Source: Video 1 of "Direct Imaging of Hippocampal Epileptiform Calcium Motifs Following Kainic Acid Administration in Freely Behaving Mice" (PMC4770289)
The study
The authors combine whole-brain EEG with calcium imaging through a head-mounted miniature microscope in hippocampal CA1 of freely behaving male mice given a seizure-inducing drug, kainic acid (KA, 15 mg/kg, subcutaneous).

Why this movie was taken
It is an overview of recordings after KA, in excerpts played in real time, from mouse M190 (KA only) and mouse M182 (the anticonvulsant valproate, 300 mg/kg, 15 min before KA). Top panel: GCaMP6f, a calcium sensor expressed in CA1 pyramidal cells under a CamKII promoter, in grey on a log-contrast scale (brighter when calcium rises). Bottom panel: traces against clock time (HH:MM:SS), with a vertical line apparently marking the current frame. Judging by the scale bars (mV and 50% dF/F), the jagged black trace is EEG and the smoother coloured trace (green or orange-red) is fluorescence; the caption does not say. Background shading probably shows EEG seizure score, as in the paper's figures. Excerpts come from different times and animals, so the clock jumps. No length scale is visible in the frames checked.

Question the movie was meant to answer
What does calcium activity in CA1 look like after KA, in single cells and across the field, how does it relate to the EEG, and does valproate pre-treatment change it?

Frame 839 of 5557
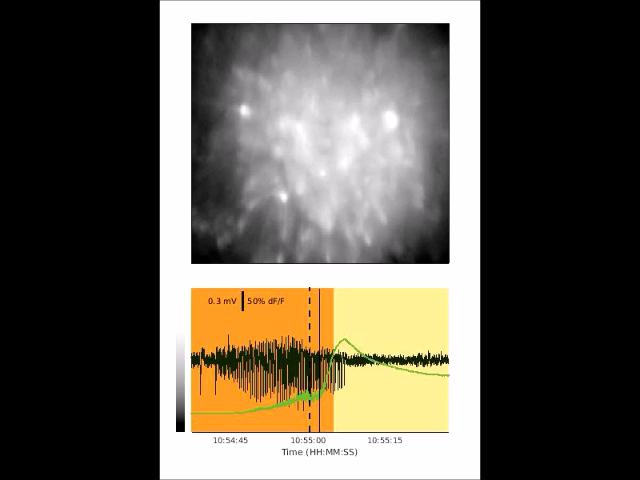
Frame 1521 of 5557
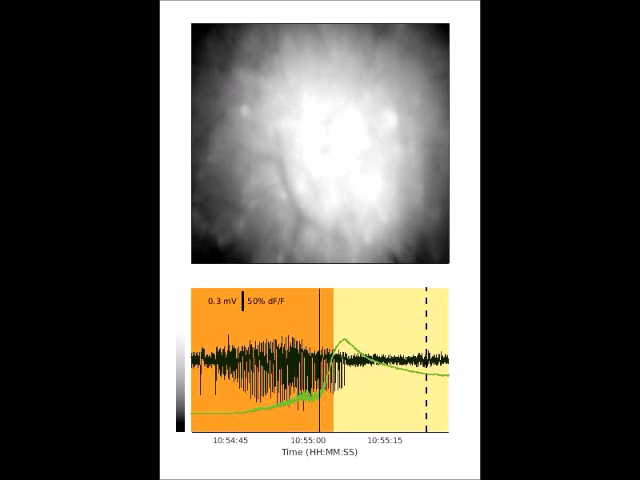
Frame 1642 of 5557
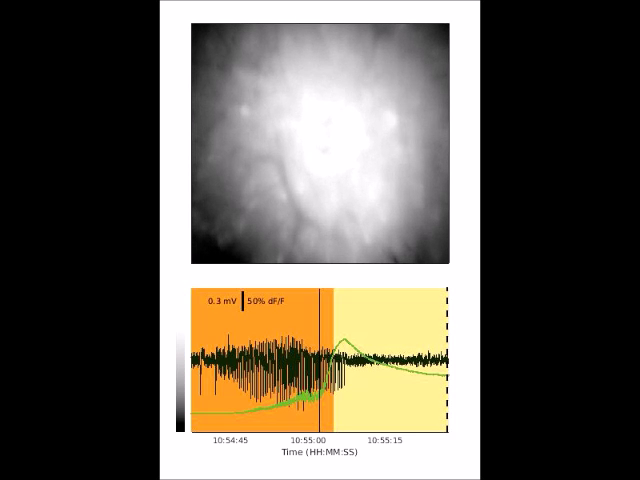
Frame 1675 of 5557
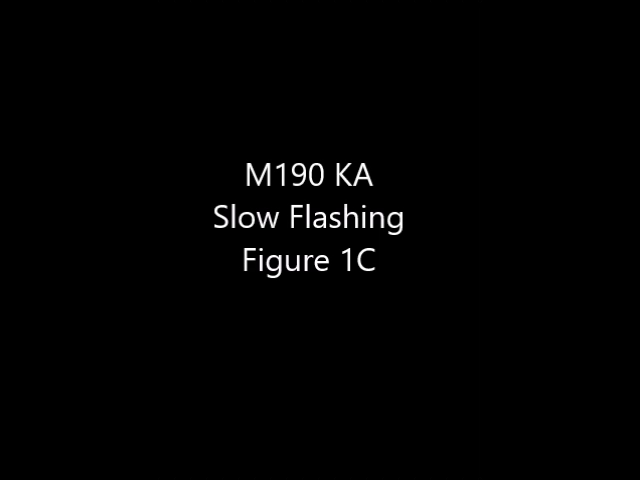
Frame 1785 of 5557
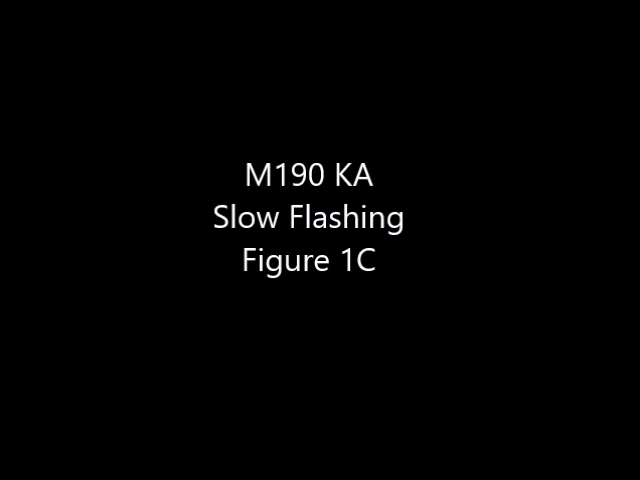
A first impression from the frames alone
A sharp calcium front sweeps CA1 before EEG spiking has stopped. Frames show tissue behind a steep border becoming brightest (frame 927) and the whole field loaded by frame 1081. The crossing takes about 4 s, and the trace climbs from about 40-50% to about 190%. EEG spikes continue during the sweep and end near the calcium peak, so the front begins before seizure termination and is not its aftermath. Spreading depolarization ending the seizure is an inference. The speed seems high for the classical form, so an ictal wavefront or a fast hippocampal variant stays open. No length scale or slow-voltage record is available.

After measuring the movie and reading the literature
Seizure calcium wave sweeping CA1, already reported
A bright wall of calcium crosses the imaged hippocampus within seconds, entering while seizure spikes are still on the EEG; it is real (2 of 2 animals shown), but it is the paper's own main finding, and calling it spreading depolarization is untested here.

What cannot be tested comes first: this movie has no DC, potassium or local CA1 recording, so spreading depolarization (SD) stays an inference, and nothing here shows that the wave ends the seizure.

What is seen is solid. In mouse M190 the CA1 field has been flashing and loading with calcium when a bright edge appears at the right margin (frames 901-911) and sweeps left until the far margin fills at about frames 1031-1041. The display rescales each frame, so tissue ahead looks falsely darker, and over a third of the field clips behind the edge. With rescaling removed, arrival time rises smoothly across the field (R2 0.92, about 0.20 field widths/s). Landmarks ahead stay within 0.6 px and the clock does not jump. M182 has a front too, from top to bottom. That is 2 of 2 wave excerpts. Six of six slow flashes in M190 show no such slow front, though display scaling blunts this control on the left.

The time order also holds in both: the front enters while EEG spikes continue. The ending is less uniform. In M190 the last spike falls at the calcium peak, just after the far margin fills; in M182 the EEG quiets with the front mid-field, about 2 s before the peak. The electrodes sit in frontal cortex and colliculus, so neither order describes CA1 firing.

SD is the best explanation, about 65%. Supporting it are the large slow rise in already recruited tissue, flat EEG afterwards, and DC-recorded hippocampal SD in 7 of 7 kainate-treated mice elsewhere (PMC8044138). A photometry study with the same kainate dose called its matching signal CSD-like (PMC6418290). Against it, an ictal wavefront could have this speed, and Fig. 2C shows small steps on the early rise, so about 23% goes to that rival.

None of the core is new. The source paper reports the wave, cites this video and gives about 1 cm/min; Figs 2C and 4D plot both events with EEG. That speed is just above the 3-9 mm/min quoted for SD, so the first reader's speed worry is mild. One caveat: Fig. 2's 20 um bar contradicts the stated speed and is probably wrong (inference).

What remains is a name later papers have supplied and a loose timing in two waves. Interest is low.

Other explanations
1) Ictal recruitment wavefront, about 23%. For: CA1 recruitment elsewhere at hundreds of um/s, which includes 1 cm/min = 167 um/s; EEG spiking present at entry in 2 of 2; steps on the early rise. Against: the field was already flashing and loaded by about 45% before the front; the rise outlasts the spikes. 2) Slow moving calcium source of the in vitro 4-AP type (about 0.01 m/s), about 7%: roughly 60 times faster than the paper's speed. 3) Motion, focus, splice or display artefact, under 3%: steady landmarks, linear clock, ordered arrival, second animal. The dimming ahead of the front is a display effect.

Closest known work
Nearest: PMC4770289 (source, opened, read in full): the same wave in the same video, with size and speed; lacks only the SD label and a stated time order against EEG. PMC6418290 (opened): same KA dose and route, photometry in CA1/CA3/DG; build-up then a large smooth wave at or after seizure end, called CSD-like, citing the source paper; no spatial front. PMC8044138 (passages opened): DC-recorded hippocampal SD after systemic kainate (60 mg/kg) in 7 of 7 mice, during or just after bursts; no calcium front. PMC10809036 (passages opened): cortex, PTZ; seizure wavefront 421 um/s and terminal wave 68 um/s in one recording. PMC13607438 (passages opened): rat PTZ, SD within 20-40 s of ictal activity. PMC9087744 (one passage): CA1 recruitment at hundreds of um/s. PMC5784157 (opening): slow source in vitro. Left as new: only a rough front-versus-EEG timing in two waves.

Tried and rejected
Splice: the M190 front enters at the mid-panel line, but the cursor is linear through it and the front travels on for about 4 s. Motion: no more than 0.6 px. Simultaneous brightening: rejected by arrival order. Raw-intensity edge tracking failed on vignetting and clipping. Trace digitisation failed twice, so dF/F is by eye. Withdrawn after checking: that the crossing and EEG end coincide equally in both animals, and that flashes are absent from the rise. Searches found no closer open-access imaging of hippocampal SD.

